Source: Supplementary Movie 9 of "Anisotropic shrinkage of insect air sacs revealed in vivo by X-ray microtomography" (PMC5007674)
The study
The authors use fast synchrotron X-ray phase contrast microtomography to record the three-dimensional structure of the air sac and tracheae over time in one live mature bell cricket (Meloimorpha japonica), held in a ventilated plastic container in normoxia at room temperature.

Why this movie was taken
It is one of three movies that each follow a single transverse slice of the air sac, at different levels along its length; this one is the 290th slice. There is no stain or label. Grey level follows refractive index: the lowest is black (air-filled spaces) and the highest is white. The largest black region in the middle is the air sac. Single panel. One tomogram takes 500 ms; 150 were collected over 75 s (0 to 75 s) and are played at 5 times real speed, so many movie frames are repeats. No scale bar or clock is shown.

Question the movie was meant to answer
Does the outline of the air sac at this level change over time, and if so, where along its edge, how and when?

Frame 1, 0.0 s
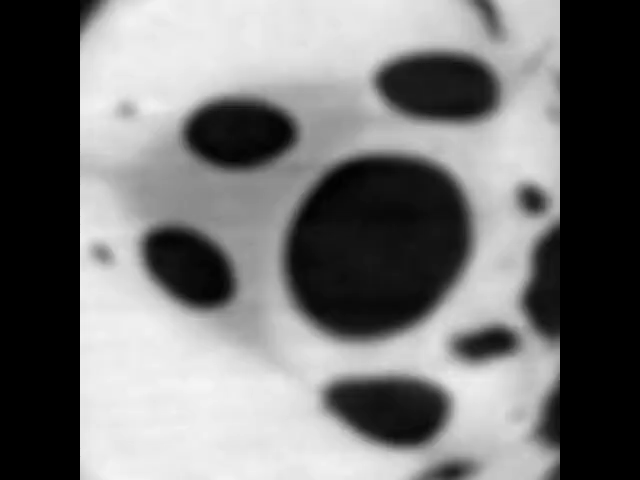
The air sac is a dilated, thin-walled part of the cricket's tracheal system, seen here in cross-section as the large central air space. It is surrounded by smaller air-filled profiles, probably tracheae, some cut obliquely, which lie in denser tissue and haemolymph. The intermediate-density region on one side of the sac may be fat body or fluid, but without a label I can't say.

In other insects, tracheae are stiffened by spiral cuticular ridges (taenidia), whereas air sacs have few or weak ones and so yield to small pressure differences. When body-wall muscles compress the abdomen, haemolymph pressure rises and squeezes the sacs, and elastic recoil refills them as the pressure falls. Sacs thus act as bellows, moving air in bulk where diffusion alone would be slow. The recording will test whether the wall yields at this level, and whether it does so evenly around the circumference or only along a compliant stretch.

At the start the sac is inflated: its outline is rounded and convex all round, with no infolding, so internal pressure and wall stiffness are balancing the surrounding pressure. One flank, facing a small neighbouring air tube, is somewhat straighter, but a single frame can't show whether that is resting shape or slight compression, nor which breathing phase this is.

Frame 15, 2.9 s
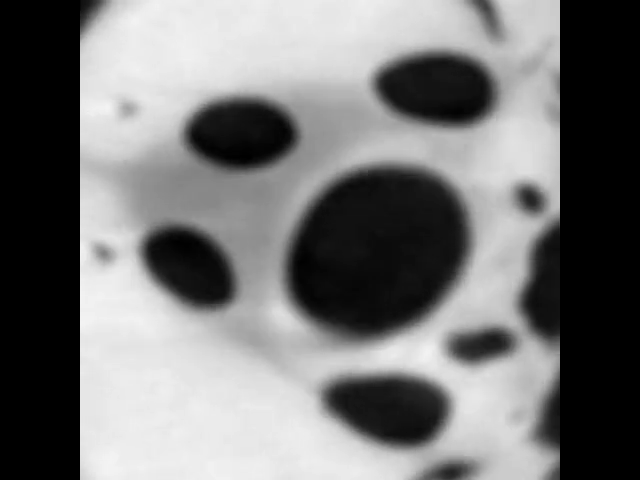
The air sac stays inflated and nearly still for a little under 2 s, then begins to yield, unevenly around its circumference. The first sign, at 1.9 s, is a slight outward bow of the wall on the side away from the large air tube that lies across the sac from the tapered one. By 2.5 s that opposite wall bulges outward by nearly a tenth of the sac's radius while the tube-facing wall flattens, so the sac is pushed across and made more oval with almost no loss of area. By 2.9 s the tube-facing wall lies well inward and the opposite wall has returned to about its resting place, leaving a section roughly 10% smaller. A doubled edge on the opposite wall suggests that it moved within this 500 ms scan.

The neighbouring large tubes keep their calibre within about 2%, though the one facing the moving wall shifts and bulges toward the sac, and the small tube beside the straight flank also shifts toward it. This fits a compliant sac among stiffer tracheae, first displaced, probably by a local push from tissue, and then compressed, probably by a muscle-driven rise in haemolymph pressure. Tissue sliding through the fixed slice could contribute. The initially straighter flank does not cave in, so that was probably its resting shape.

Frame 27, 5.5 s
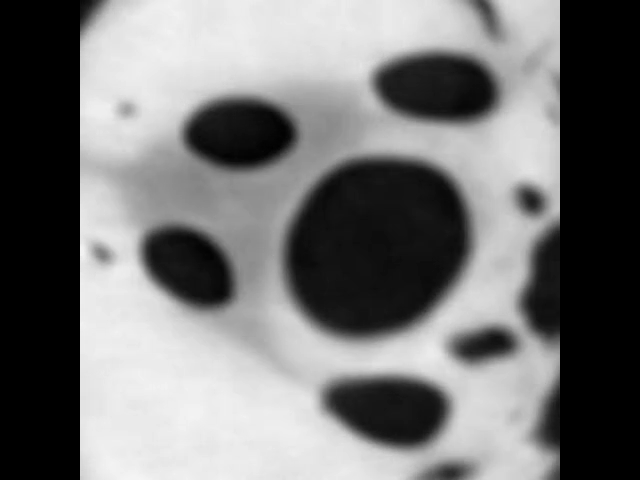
The air sac's wall springs back unevenly, and the opposite wall now takes its turn inward. At 3.4 s the tube-facing wall is already recovering, while the opposite wall has swung from its earlier outward bulge to well inside its resting line, more than a tenth of the sac's radius. Next to it, the wall facing the intermediate-density region bows out, which makes the blunt corner. Both walls then relax, fast until about 4 s and more slowly to 5.5 s. Motion within a scan could sharpen the angular outline at 3.4 s.

Refilling is not complete: at 5.5 s the outline is rounded again but the section is still about 2–3% smaller than before the stroke. The large air tube that had bulged toward the sac loses that bulge, and the other large tubes barely change. This fits haemolymph pressure falling as muscles relax, with elastic recoil drawing air back in, probably an inspiratory phase; airflow itself is not visible. The inward swing of the second wall means the stroke is more than one push and release, perhaps a travelling squeeze or tissue rebounding against the sac. The flank beside the small tube is straight again in the refilled sac, supporting a resting shape.

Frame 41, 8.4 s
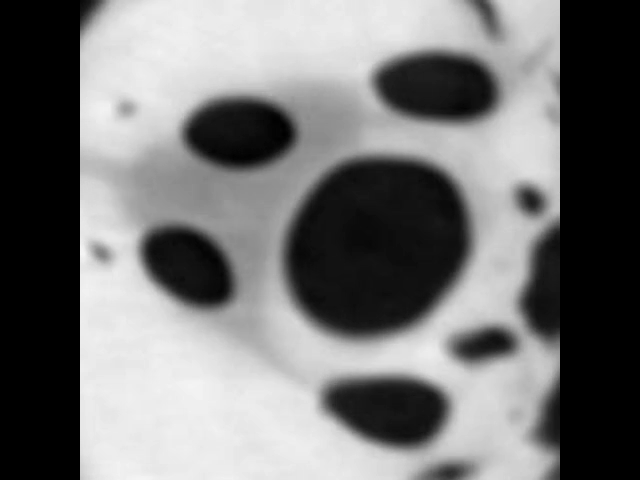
The air sac stays in its pause: from 5.5 to 8.4 s its section keeps the same rounded outline, and neither of the stretches that yielded earlier moves inward again. It remains about 3% smaller in area than before the stroke, with most of the shortfall along the two walls that had moved. The neighbouring large tubes and the small air tube beside the straight flank hold their shape and place, apart from shifts no larger than the variation between successive scans.

The squeeze and fast recovery took roughly 2 s, whereas the sac has now been quiet for about 4 s, so at this level ventilation looks like brief strokes separated by longer pauses rather than continuous pumping. During the pause the compressing muscles are probably relaxed, with wall recoil and haemolymph pressure nearly in balance; the small deficit suggests that recoil or inflow finishes the refill slowly. Gas could still move by diffusion, but the slice shows neither airflow nor whether the spiracles are open. One stroke is too few to say whether the rhythm is regular.

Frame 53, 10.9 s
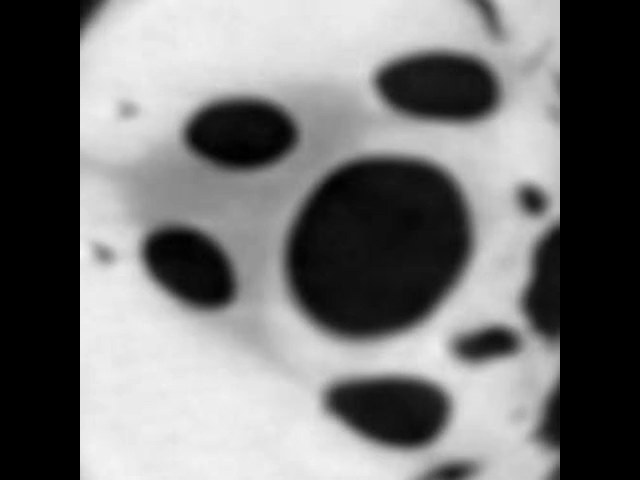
The air sac is still in its pause: from 8.4 to 10.9 s its section stays rounded, and the stretches of wall that yielded in the first stroke show no new flattening. Its area is steady, still about 2% below the value before that stroke, so refilling is very slow. The neighbouring large tubes keep their calibre and shape, and the flank beside the small tube stays straight. All the air spaces jitter together by a very small amount from scan to scan, so this is slight movement of the body or of the image, not compression of the sac.

The sac has now been quiet for more than 6 s, about three times as long as the squeeze and recovery together. A steady outline for this long suggests that no strong pulse of haemolymph pressure is reaching this level. That does not mean the whole sac is still: in the companion recording at the 110th slice, near its other end, the section swells by more than a tenth during these same seconds. Different parts of the sac therefore work to different rhythms, so the muscles acting here are probably relaxed while tissue elsewhere still pumps.

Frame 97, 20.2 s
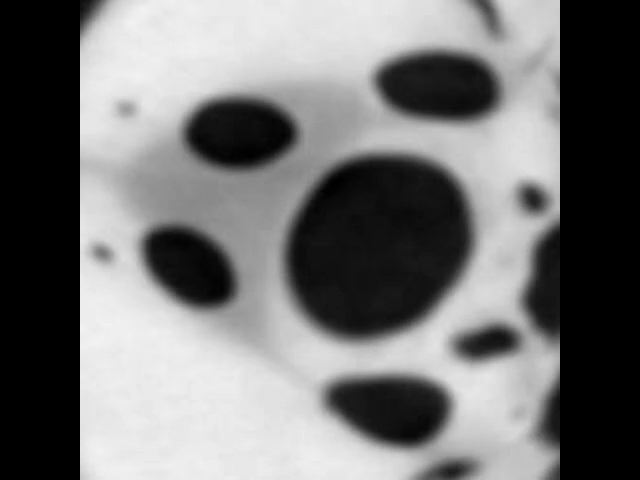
The air sac makes a second brief stroke, then returns to its resting shape. From 13.4 s the opposite wall bows outward and the tube-facing wall moves inward; both are furthest displaced at 14.1 s, and the large air tube facing the inward wall bulges toward the sac, as before. The sac is displaced and more oval with no measurable loss of area. The other large tubes hardly move, so this is not a shift of the whole body or image. Both walls then relax smoothly over about 1.5 s, and this time the opposite wall does not swing inward past its resting line.

By 15.5 s the outline is rounded again, and it stays so to 20.2 s, with its area back to within about 1% of the value before the first stroke. A repeat on the same two stretches of wall suggests that the push, or the sac's compliance, is greatest there. Because one wall goes out as the other comes in, a local push from muscle, gut or other tissue explains this stroke better at this level than an even rise in haemolymph pressure. The two strokes begin about 11 s apart, with nothing between them.

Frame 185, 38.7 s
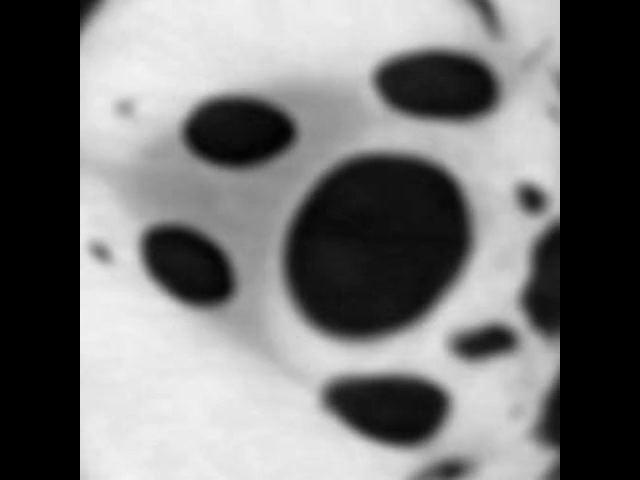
The air sac makes two strokes, each followed by a pause. The first, near 25 s, is strong and repeats the opening one. From 24.2 s the opposite wall bows out, at 24.6 s the tube-facing wall flattens inward, and by 25.2 s the section is about 6% smaller. At 25.6 s the opposite wall has swung inside its resting line while the wall facing the intermediate-density region bows out, giving an angular outline. By 26.0 s the sac is nearly round.

The second stroke, at 35.3–37.2 s, repeats the gentler pattern of 14.1 s. The opposite wall bows out, the tube-facing wall slopes inward, the tube beside it shifts toward the sac, and both walls relax with a loss of area of about 1% and no inward swing of the opposite wall. The other large tubes barely change in either stroke, and the sac is rounded again at 38.7 s.

Strokes have now begun about 11 s apart three times in succession, so a regular rhythm is well supported, probably set by rhythmic motor output that this movie cannot show. Their form differs: some strokes mainly displace the sac, whereas others also squeeze it. Sliding through the slice could mimic part of this. Each time the wall recovers without lasting loss, probably by elastic recoil.

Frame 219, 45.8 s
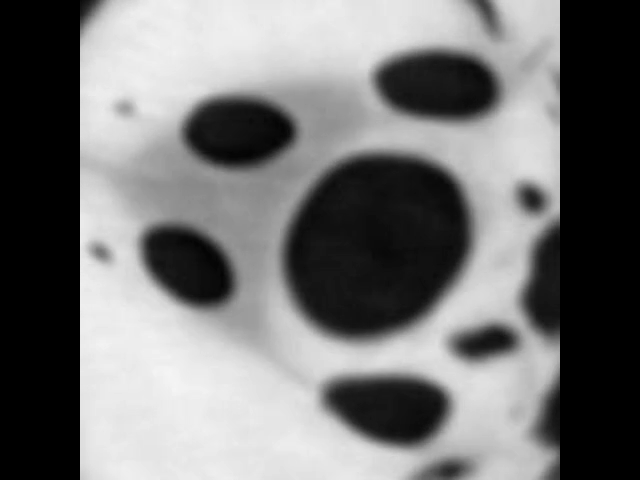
The air sac is resting between strokes. From 38.7 to 45.8 s its section stays full and rounded, and neither the tube-facing wall nor the opposite wall makes another stroke. The large tube facing the sac keeps its resting form without bulging, and the other tubes hold their calibre. The section enlarges by only about 1–2% and then slips back slightly, spread around the edge, so this is slow filling or a small slide of tissue through the slice rather than a pulse. The flank beside the small tube looks very slightly straighter in some scans, but the difference is too small to count as compression.

The sac has now been at rest for over 8 s since it rounded out at 37.2 s, so wall recoil and haemolymph pressure are probably back in the same balance as after earlier strokes, with no sign of lasting deflation. A quiet spell of this length is what strokes about 11 s apart would leave between them.

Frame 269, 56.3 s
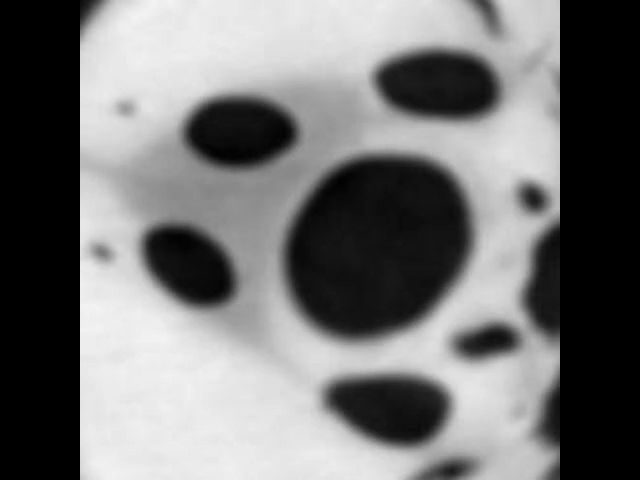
The air sac makes another strong two-phase stroke and then returns to rest. From 46.2 s the opposite wall bows out, reaching its furthest at 46.8 s; the tube-facing wall moves inward to its limit at 47.3–47.9 s, and the large tube facing it shifts toward the sac. At 47.9 s the opposite wall has swung inside its resting line while the wall facing the intermediate-density region bows out, and the section is about 6% smaller. Area is back by 48.3 s and the outline by 48.7 s, and no further stroke follows up to 56.3 s.

This stroke begins about 11 s after the previous one, the fourth such interval in a row, so a regular rhythm is well supported, probably set by rhythmic nerve output to the breathing muscles, which this movie cannot show. Its inward swing of the opposite wall matches the strokes near 3 and 25 s, not those near 14 and 36 s, so strong and gentle strokes have alternated so far.

From 49 to 56 s the section is about 1% smaller than in the pause before the stroke, which could be marginally incomplete refilling or a small shift of tissue through the slice.

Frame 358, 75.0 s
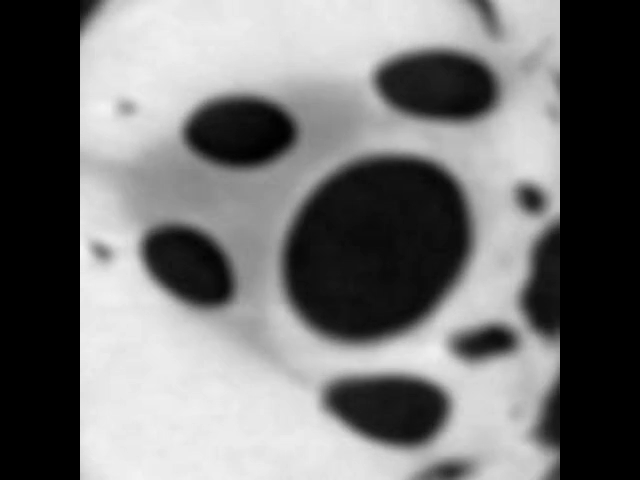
The air sac makes one complete stroke and begins another as the recording ends. From 60.5 s the opposite wall bows out, at 60.9 s it is furthest out, and by 61.3 s the tube-facing wall is furthest in. The section is about 4% smaller at 62.0 s and rounded again by 63 s. The opposite wall goes back only to its resting line, without swinging further in, so this stroke resembles those near 14 and 36 s, though it squeezes the sac more.

Between strokes, from 63 to 73 s, the section grows by about 2%, slow filling or tissue moving through the slice. At 73.9 s the opposite wall bows out again and the tube-facing wall moves in, most at 74.6 s; at 75.0 s both are partly back. The recording stops before it can show whether an inward swing follows.

These two strokes begin about 14 and 13 s after the ones before them, longer than the earlier 11 s, so the pumping is rhythmic but its interval is not fixed. Breathing drive may be weakening, though two intervals are few. Overall, the sac at this level yields briefly on the same two opposed stretches and recovers without lasting deflation, probably by elastic recoil.

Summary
The air sac, a thin-walled compliant part of the tracheal system, rests inflated and yields briefly in seven strokes, near 2.5, 14, 25, 36, 47, 61 and 74 s; the recording cuts off the last. Each complete stroke lasts about 1.5–2 s. The wall opposite the large facing tube bows outward first, or at least as early, and the tube-facing wall then moves inward, peaking up to two scans (about 1 s) later, so the section is displaced and made more oval. In the strokes near 3, 25 and 47 s the opposite wall then swings inward past rest, and the section shrinks by about 10, 6 and 6%. The strokes near 14 and 36 s cost 1% or less and the one near 61 s about 4%, without that swing. Neighbouring tubes keep their calibre within about 2%, but the facing large tube shifts and bulges toward the sac.

Intervals were about 11 s four times, then 14 and 13 s, so a rhythm is well supported. A local tissue push or muscle-driven haemolymph pressure probably drives it, and elastic recoil probably restores the wall; in flies, air sac cuticle contains a resilin-like elastic protein (PMC8285419).

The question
The movie answers most of it clearly. The outline at this level changes repeatedly and unevenly: the tube-facing wall moves in, the opposite wall goes out, and in three strokes that wall then goes in (3.4, 25.6 and 47.9 s). The flank beside the small tube stays nearly still. Between strokes the section returns to a rounded outline within about 2–3% of the same area; after the first stroke this took about 10 s.

The movie only partly shows what the change means. One slice cannot separate loss of volume from displacement or tissue sliding through it, and neither airflow nor muscle activity is visible. Abdominal pumping can occur in insects with the spiracles closed and no gas exchange (PMC6465363), so "expiration" stays a guess. The companion 180th slice loses about 2–5% of its area at the same seven times, so the strokes are not peculiar to this level.

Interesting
1. Strokes alternate: those near 3, 25 and 47 s have the inward swing, while those near 14, 36 and 61 s do not. The 180th slice shows the same alternation, so it is unlikely to be a fault of one slice. Two alternating motor patterns could explain it. Moderate confidence in the pattern, since six complete strokes could alternate by chance and a brief swing could be blurred within a 500 ms scan; low in the cause. Longer, faster scans with abdominal muscle recordings would test it.

2. The opposite wall first moves outward, although uniform haemolymph pressure should compress the sac. A local push from muscle, gut or tissue around the facing tube, which moves the same way, may displace it; in a beetle, sliding of the gut has been proposed to shift volume inside the body (PMC6465363). Moderate confidence. Whole-volume tracking of sac and tissues, with pressure measurements, would separate displacement from emptying.

3. One sac runs two rhythms. While this level pulses every 11–14 s, the companion 110th slice swells and shrinks by about 10–15% roughly every 8 s, and only its shape is nudged at the moment of each stroke. Separate pumps, or pressure compartments along the body, could explain this. Fairly sure of the timing, low confidence in the cause. Recording from the nerves to each pump would test it.

4. Intervals lengthen from about 11 to 13–14 s after 47 s. Breathing drive could be falling, perhaps through changed carbon dioxide or settling after handling. Fairly sure of the timing, but only two long intervals support a trend. Longer recordings at varied carbon dioxide and X-ray dose, with unirradiated controls, would test this.

